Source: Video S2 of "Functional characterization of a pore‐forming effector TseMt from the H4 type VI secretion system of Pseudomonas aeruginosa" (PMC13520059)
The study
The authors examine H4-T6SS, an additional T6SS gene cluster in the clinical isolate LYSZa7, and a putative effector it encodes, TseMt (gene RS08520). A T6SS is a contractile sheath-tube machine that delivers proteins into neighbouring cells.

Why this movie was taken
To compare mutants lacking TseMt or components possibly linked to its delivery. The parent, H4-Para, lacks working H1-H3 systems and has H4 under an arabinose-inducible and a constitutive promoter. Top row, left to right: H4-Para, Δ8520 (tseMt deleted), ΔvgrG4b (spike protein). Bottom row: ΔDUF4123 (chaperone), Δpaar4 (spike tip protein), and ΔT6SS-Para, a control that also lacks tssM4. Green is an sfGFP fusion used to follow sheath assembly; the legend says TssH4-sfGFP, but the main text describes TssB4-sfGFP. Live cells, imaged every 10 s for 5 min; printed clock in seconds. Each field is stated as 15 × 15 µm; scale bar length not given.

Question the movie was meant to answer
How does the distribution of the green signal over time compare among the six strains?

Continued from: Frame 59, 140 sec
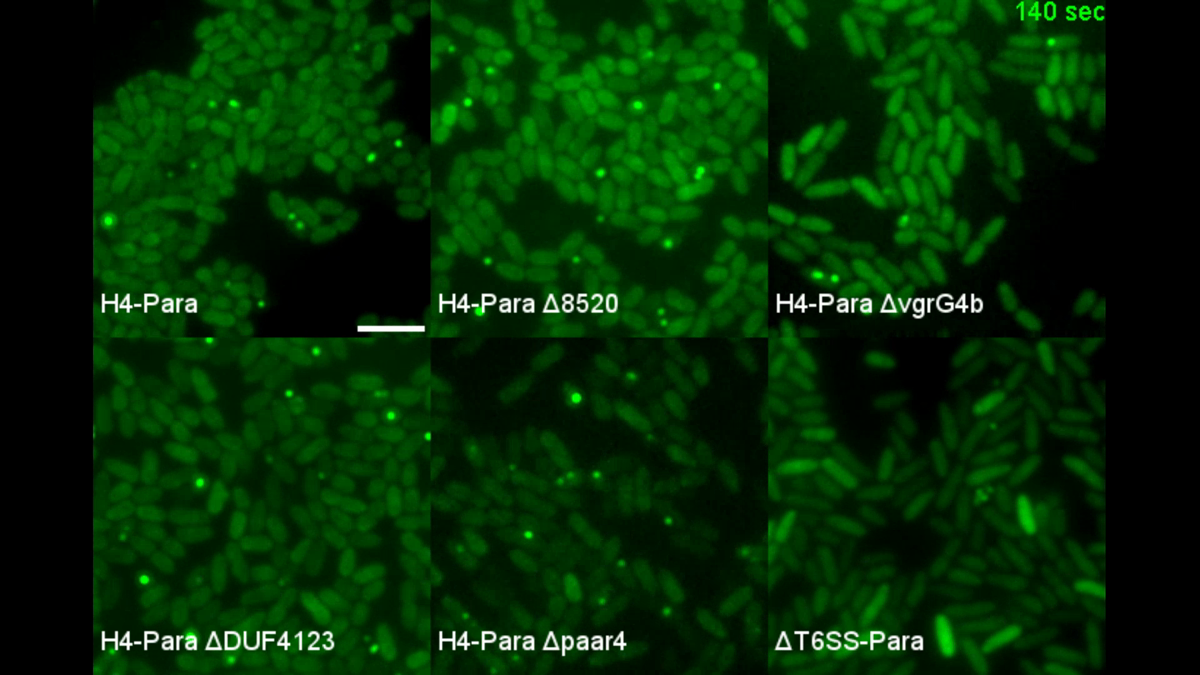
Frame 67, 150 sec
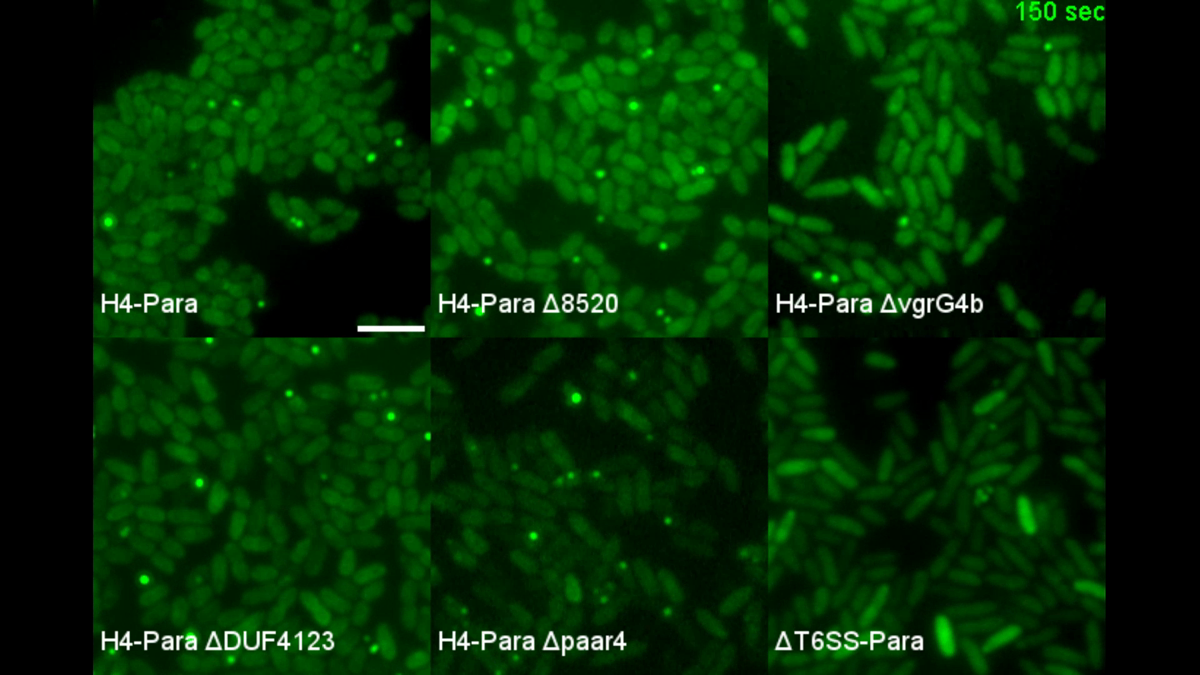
Cells lacking TseMt add another H4 assembly while older ones keep moving. The focus that began to emerge near the top of the Δ8520 colony nearly doubles in signal by 150 s. The pair that had swung nearly end to end pivots back to almost side by side at similar spacing, while its neighbours stay still. This reversal suggests random, confined tumbling of two linked bodies, such as pieces of a spent sheath or an aggregate, although two independently moving assemblies could look the same. Other Δ8520 foci, including the merged one, shift by a fraction of a cell width.

A bright Δpaar4 focus and the upper ΔvgrG4b focus also move, so this mobility does not depend on losing any one component. In the parent, one of the bright upper foci dims and becomes more compact, and the foci in the isolated group draw closer together. The first change could be partial disassembly or reorientation.

ΔDUF4123 keeps its main foci and resolves a faint close pair. ΔT6SS-Para remains static: its clearest punctum keeps its place, although so few faint puncta make a weak comparison for mobility.

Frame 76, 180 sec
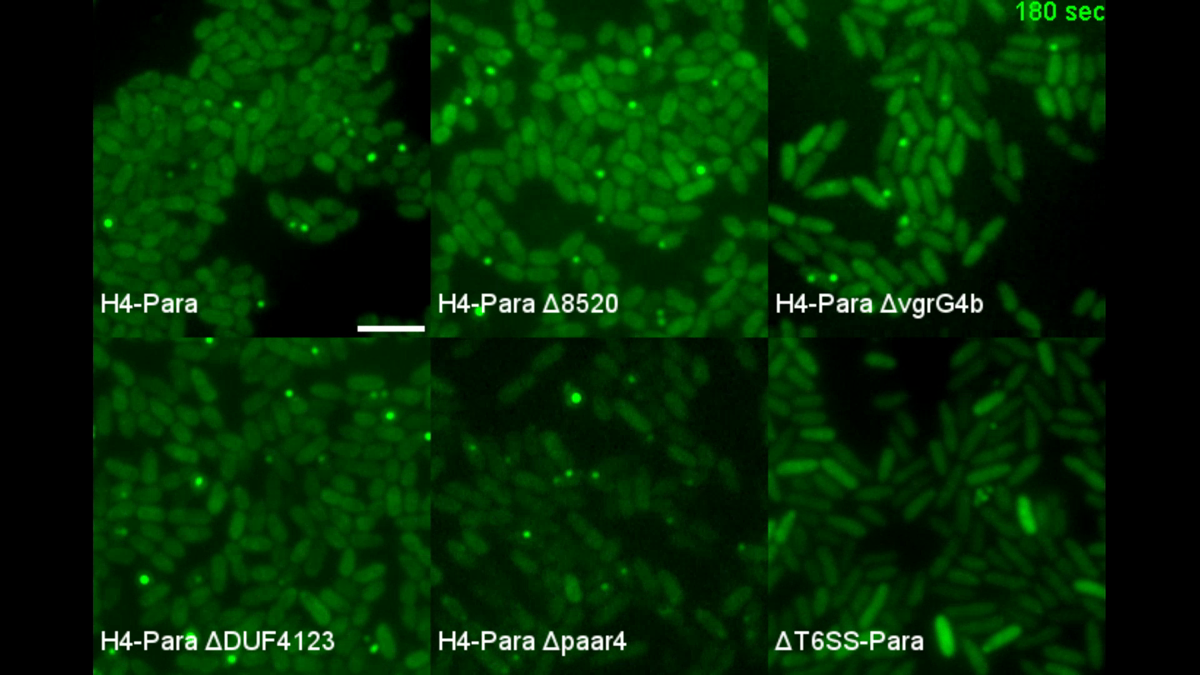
Cells lacking VgrG4b assemble several new H4 structures in this interval. In the central packed group, a cell that had only diffuse signal shows a weak, slightly elongated brightening by 160 s, then a compact focus by 170 s that is brighter at 180 s. A second focus strengthens at a nearby cell end, and a third, small one appears higher in the group. The elongated start is the nearest the movie has come to a sheath extending and then contracting, but a focus simply growing or moving into the focal plane could look the same. One partner of the lower pair dims and recovers.

The parent also builds: two close foci emerge from 160 s among cells that had only diffuse signal, while one established upper focus weakens without disappearing. In Δ8520, the tumbling pair becomes one bright focus by 160 s and stays single, as the upper pair did, so stable association or loss of one partner is likelier than brief overlap. Its colony-edge focus fades.

Two well-defined Δpaar4 foci are largely lost between 160 and 180 s while others persist, which suggests some real disassembly, although that field also dims. ΔDUF4123 changes slowly, with faint foci strengthening slightly, and ΔT6SS-Para remains static.

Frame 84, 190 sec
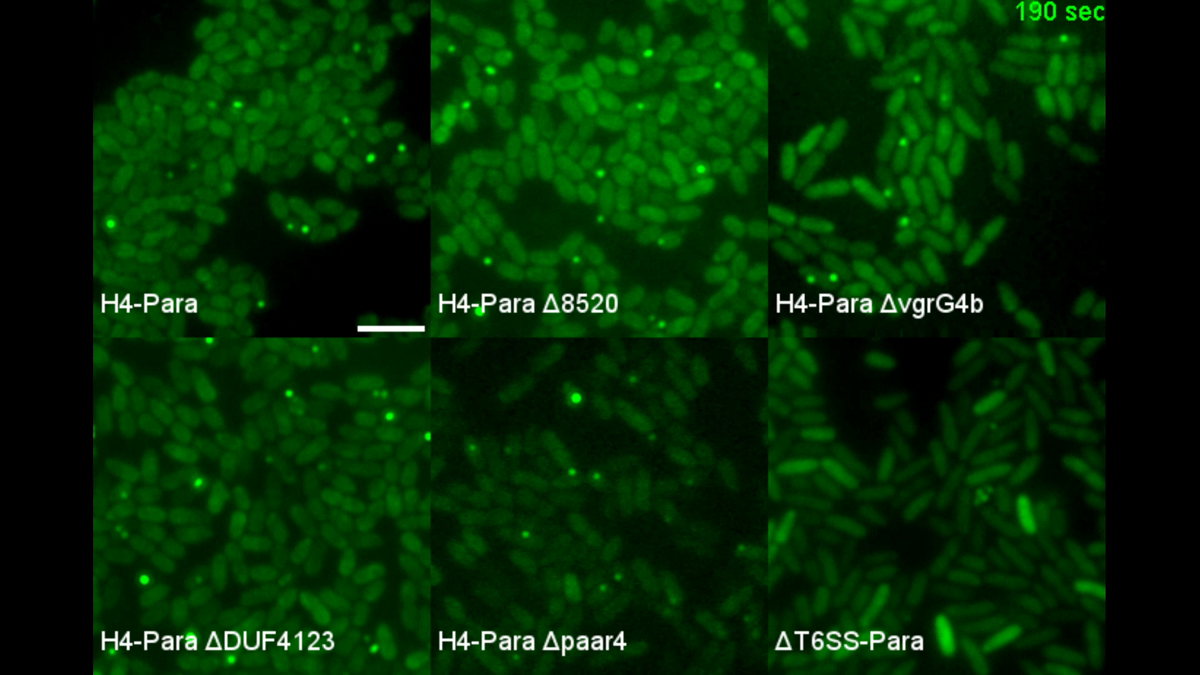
Cells lacking TseMt lose part of an H4 assembly here. In Δ8520, the bright focus left after the upper pair merged shifts by about half a cell width within 10 s and loses about a third of its signal, while neighbouring foci stay bright. Partial disassembly would do this, and so would a partner leaving the focal plane. The lowest Δ8520 pair also swings from end to end to oblique as one partner fades.

In ΔvgrG4b, the focus at a cell end beside the central packed group, which had strengthened up to 180 s, dims by about a third. Nearby foci stay bright, so whole-field drift is unlikely, but tilt, a local focal change or early recycling would look alike. The upper ΔvgrG4b focus makes another step within its stacked cells.

The parent's isolated pair separates slightly and a Δpaar4 focus shifts too, so loosely held assemblies occur with or without these components. One of the parent's recent foci keeps brightening, and a small ΔDUF4123 focus strengthens on the left side of its field, so assembly continues alongside this movement. ΔT6SS-Para remains static, and no contraction is resolved.

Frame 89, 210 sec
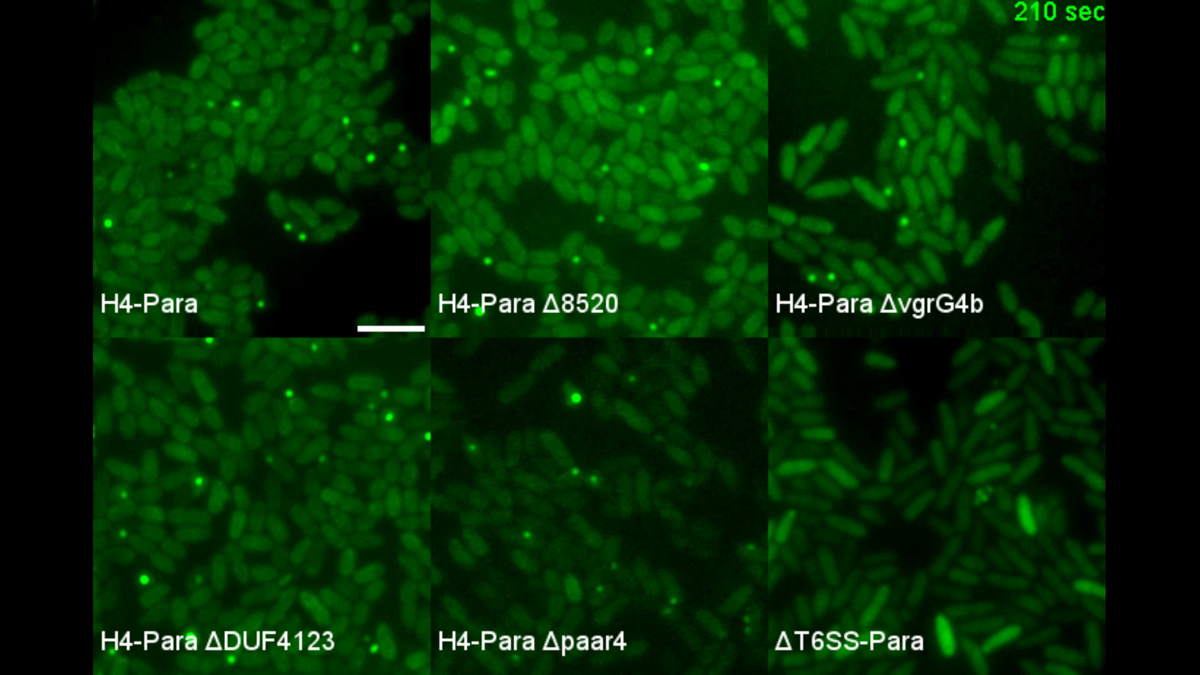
Cells in several strains keep assembling H4 structures while older ones move. In the parent, one of the foci that emerged near 160 s nearly doubles its signal between 190 and 210 s. In ΔDUF4123, two small foci on the colony's left side strengthen against a steady field, which fits new assembly better than a focal change. In ΔvgrG4b, the cell-end focus beside the central group looks compact again, so its brief dimming was more likely tilt or a focal change than recycling. A different focus in the upper stacked cells fades, and the lower pair persists.

Δ8520 turns over too. A faint focus at the colony edge is lost by 200 s, while a bright focus among the packed cells becomes smaller, then looks elongated at 210 s. That could be two associated pieces partly resolving, or one short sheath tilting. Another Δ8520 focus moves a fraction of a cell width and dims, leaving a fainter spot behind, as if part of the assembly had separated.

The parent's isolated pair closes up, then separates in a new orientation. Small foci also sharpen in Δpaar4, where focus varies. ΔT6SS-Para remains static. No contraction is resolved.

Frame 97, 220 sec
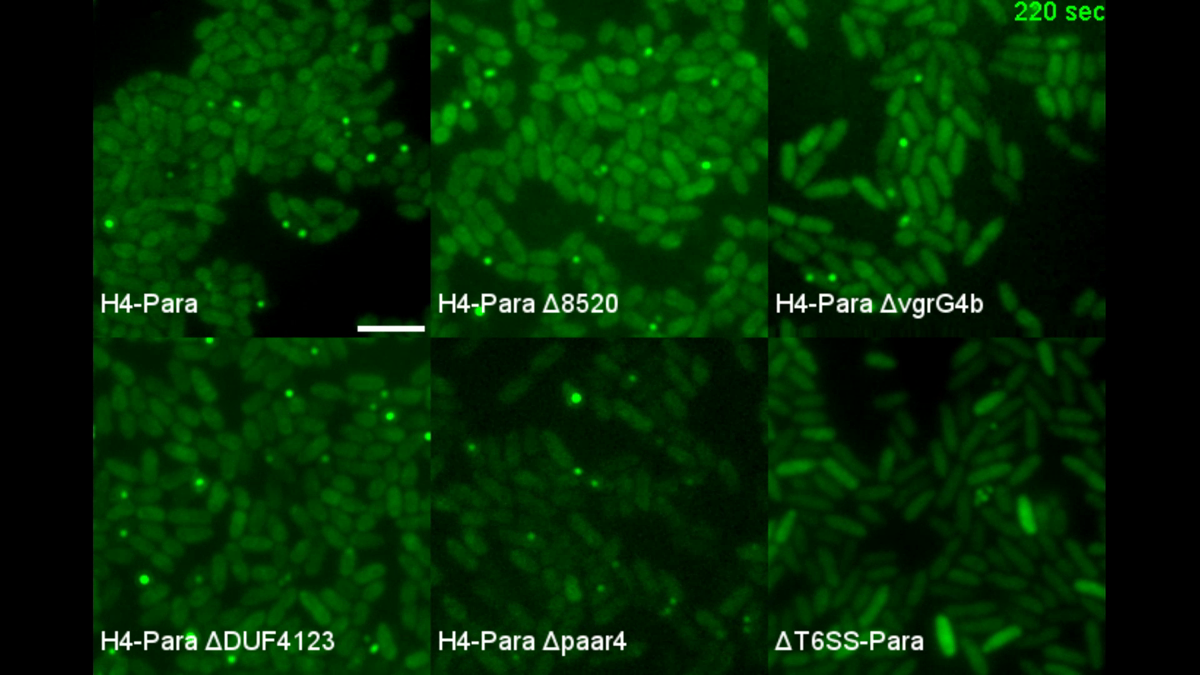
Cells lacking VgrG4b strengthen one H4 assembly while another weakens. In ΔvgrG4b, the small focus high in the central group, present since about 160 s, brightens clearly at 220 s. The focus at a cell end beside the same group dims to a fainter, blurred spot, as it did briefly at 190 s, while the bright focus above it and the lower pair hold. Its repeated dimming and recovery fits tilt or focal movement better than disassembly.

In Δ8520, the focus among the packed cells that looked elongated at 210 s is compact and round again at 220 s. A sheath contracting could look like this, but the focus was already compact before it elongated. Two linked pieces turning into line, or one short sheath tilting, therefore fits at least as well. A second Δ8520 focus further inside the group shifts slightly and dims.

One upper parental focus fades, and the isolated pair shifts slightly. Two neighbouring Δpaar4 foci also move a little. ΔDUF4123 keeps its main foci, and ΔT6SS-Para remains static.

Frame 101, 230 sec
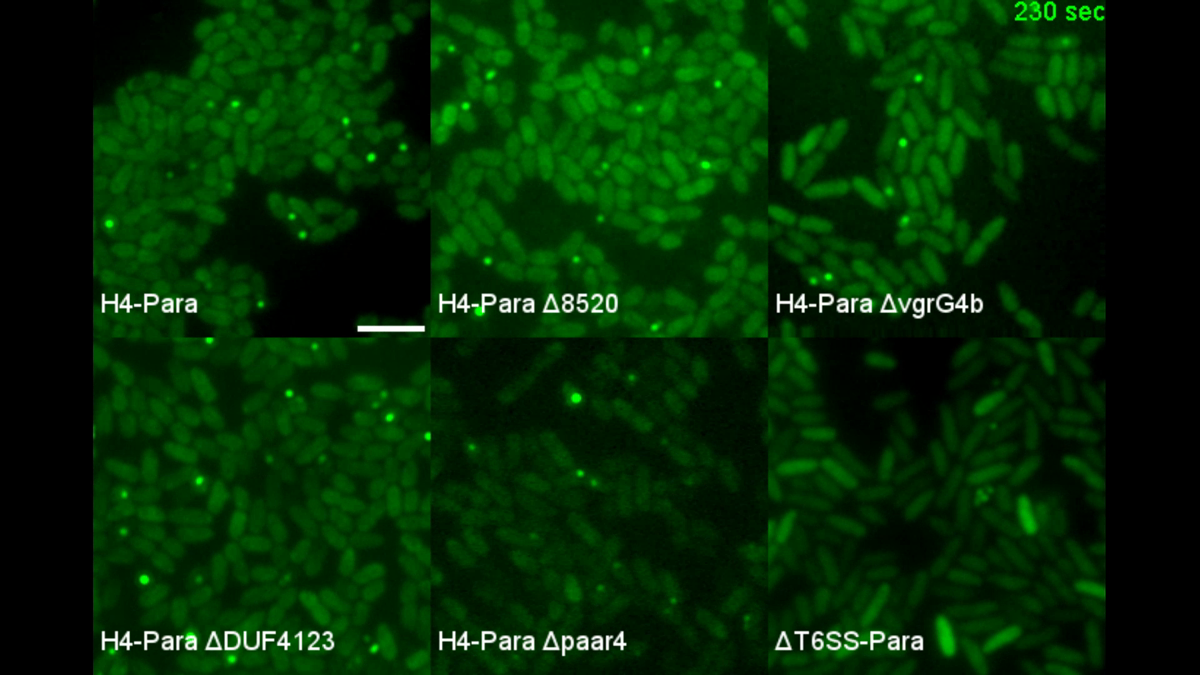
The H4 assemblies mainly rearrange during this step, alongside one gain and one loss. In ΔvgrG4b, the focus high in the central group brightens further, so this assembly has grown for about a minute without VgrG4b. In Δpaar4, a focus that had been bright since the start loses most of its signal while its close neighbours hold, which suggests disassembly or exit from the focal plane rather than fading of the whole field.

Also in ΔvgrG4b, the lower pair draws together and turns from level to oblique while the surrounding cells hold still. The parent's isolated pair also changes, as one focus moves a fraction of a cell length and the gap widens. Such movement fits loosely held assemblies, perhaps spent sheaths, and again does not depend on VgrG4b being absent.

In Δ8520, the elongated focus that formed at 120 s in the upper packed cells swings to a steeper angle, and several foci shift slightly. The bright focus deeper among the packed cells looks slightly uneven again, which fits a tilting short sheath or two associated pieces better than a single contraction.

A faint ΔvgrG4b focus beside the central group sharpens modestly, possibly from focus or tilt. ΔDUF4123 keeps its main foci, and ΔT6SS-Para remains static.

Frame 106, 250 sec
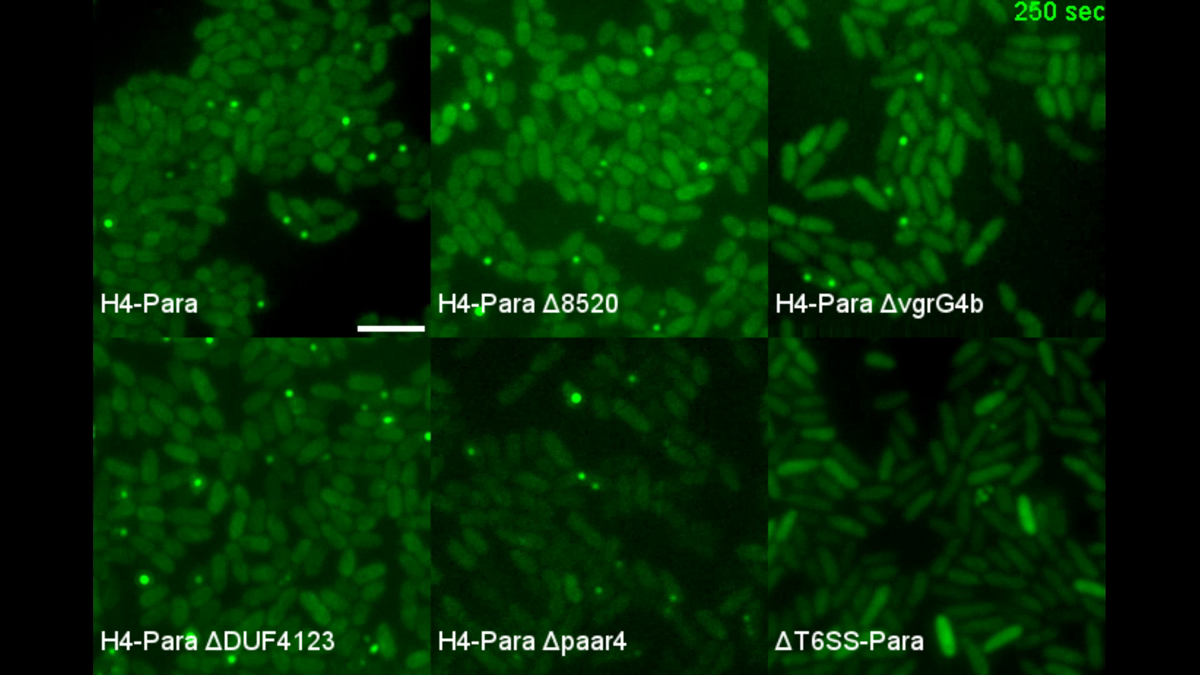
The H4 assemblies keep moving, and one long-lived assembly is lost. In Δpaar4, the focus that faded at 230 s has gone by 240-250 s, leaving its cell only diffuse, while the strain's brightest focus and a close pair nearby persist. That pattern fits disassembly, although this field is dim and focus varies.

In ΔvgrG4b, the lower pair moves apart by 240 s, widening its gap by about half and tilting the opposite way, then holds while the surrounding cells stay still. Tilt along the line of sight can change an apparent gap, but a shift this large in a narrow cell favours two separate, loosely held assemblies over rigidly joined pieces. The parent's isolated pair also spreads further, so this freedom is not a mutant defect.

In Δ8520, one focus shifts a fraction of a cell width by 240 s, and shifts again by 250 s as it dims, which could be partial disassembly or drift out of focus. The elongated upper focus turns and becomes compact, and the uneven focus among the packed cells looks round again, as expected of tilting or overlap. A faint spot near the lowest focus at 250 s could be new assembly or a returning partner.

ΔDUF4123 keeps its main foci, and ΔT6SS-Para remains static. No contraction is resolved.

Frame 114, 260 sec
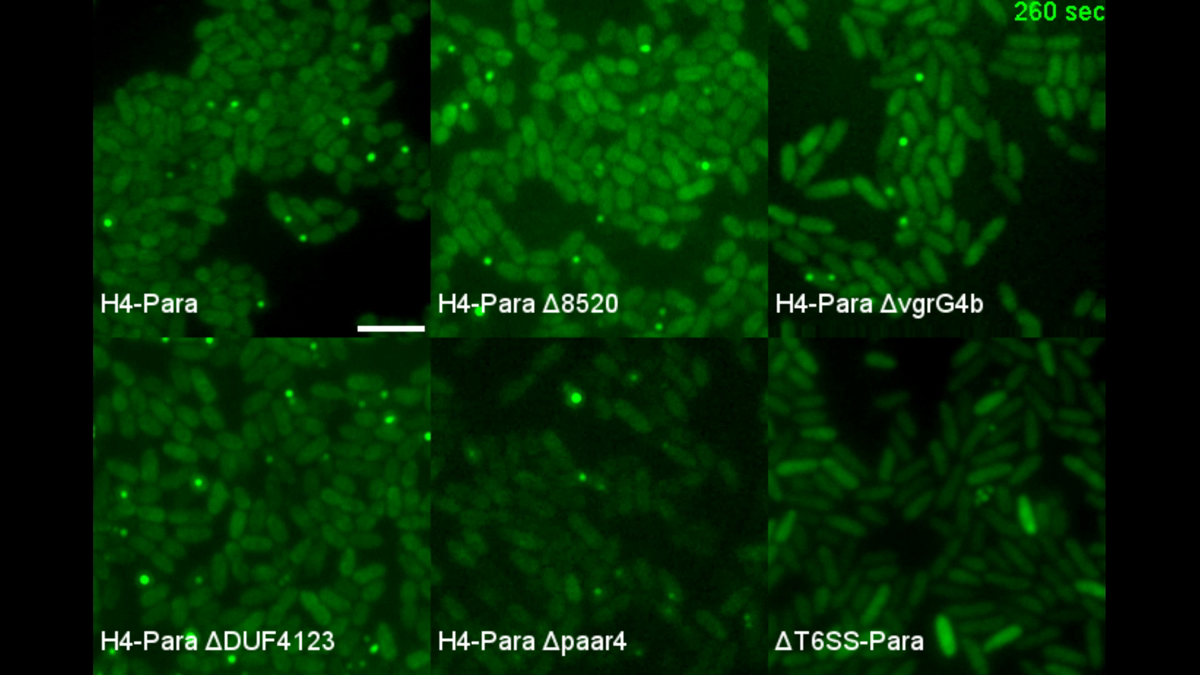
Cells keep moving their H4 assemblies and may also be losing a few. In Δ8520, a small focus in the upper packed cells fades within this 10 s step, while the one deeper in the group shifts again and dims further. Neighbouring bright foci persist, so local disassembly is possible, but tilt or movement out of the focal plane would look the same. The faint spot near the lowest Δ8520 focus is still there, making it a real assembly or returning partner rather than flicker.

In ΔvgrG4b, the lower pair swings from oblique back to level at similar spacing while its surrounding cells hold still. This fits confined, loosely held assemblies better than fixed machines. The parent's isolated pair also tilts more steeply.

One member of a close Δpaar4 pair nearly vanishes while its partner stays, but several other foci there soften together, so focal drift probably contributes. ΔDUF4123 keeps its main foci, and ΔT6SS-Para remains static.

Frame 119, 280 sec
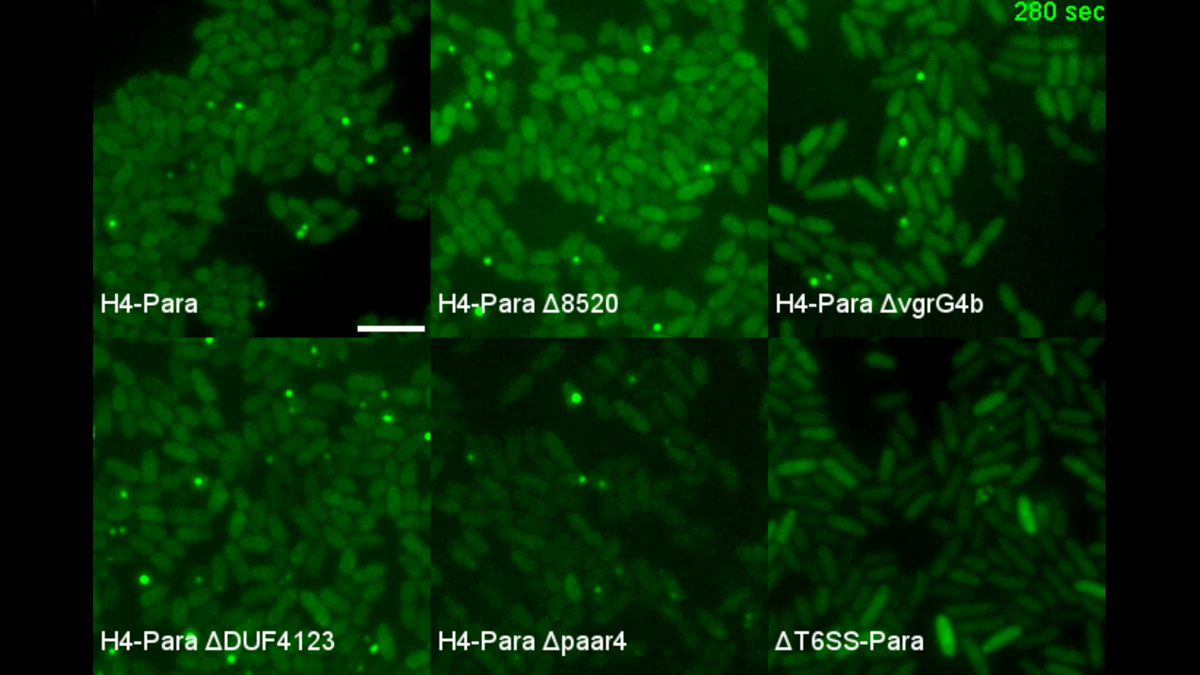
Cells lacking TseMt reshape several H4 assemblies here. In Δ8520, the bright focus at the right of the packed group puts out a short, faint extension by 270 s and is compact again at 280 s. A neighbouring assembly drifting past or a short sheath tilting would look like this, and if the tag is on TssH4 an extending sheath would not be expected to show at all. A second focus deeper in the group resolves into two at 270 s, then fades. The lowest pair becomes one bright focus, by overlap, association or loss of the fainter partner.

New foci still appear elsewhere. ΔDUF4123 gains a clear partner beside one focus, and in the central ΔvgrG4b group a cell with only diffuse signal at 270 s holds a faint focus at 280 s, so assembly continues late in the movie without either protein.

Movement is also common: the parent's isolated pair swings upright and closes up, and the lower ΔvgrG4b pair draws together obliquely.

The Δpaar4 partner that nearly vanished at 260 s is back, and other foci there sharpen with it, so that loss was probably focal drift rather than disassembly. ΔT6SS-Para remains static.

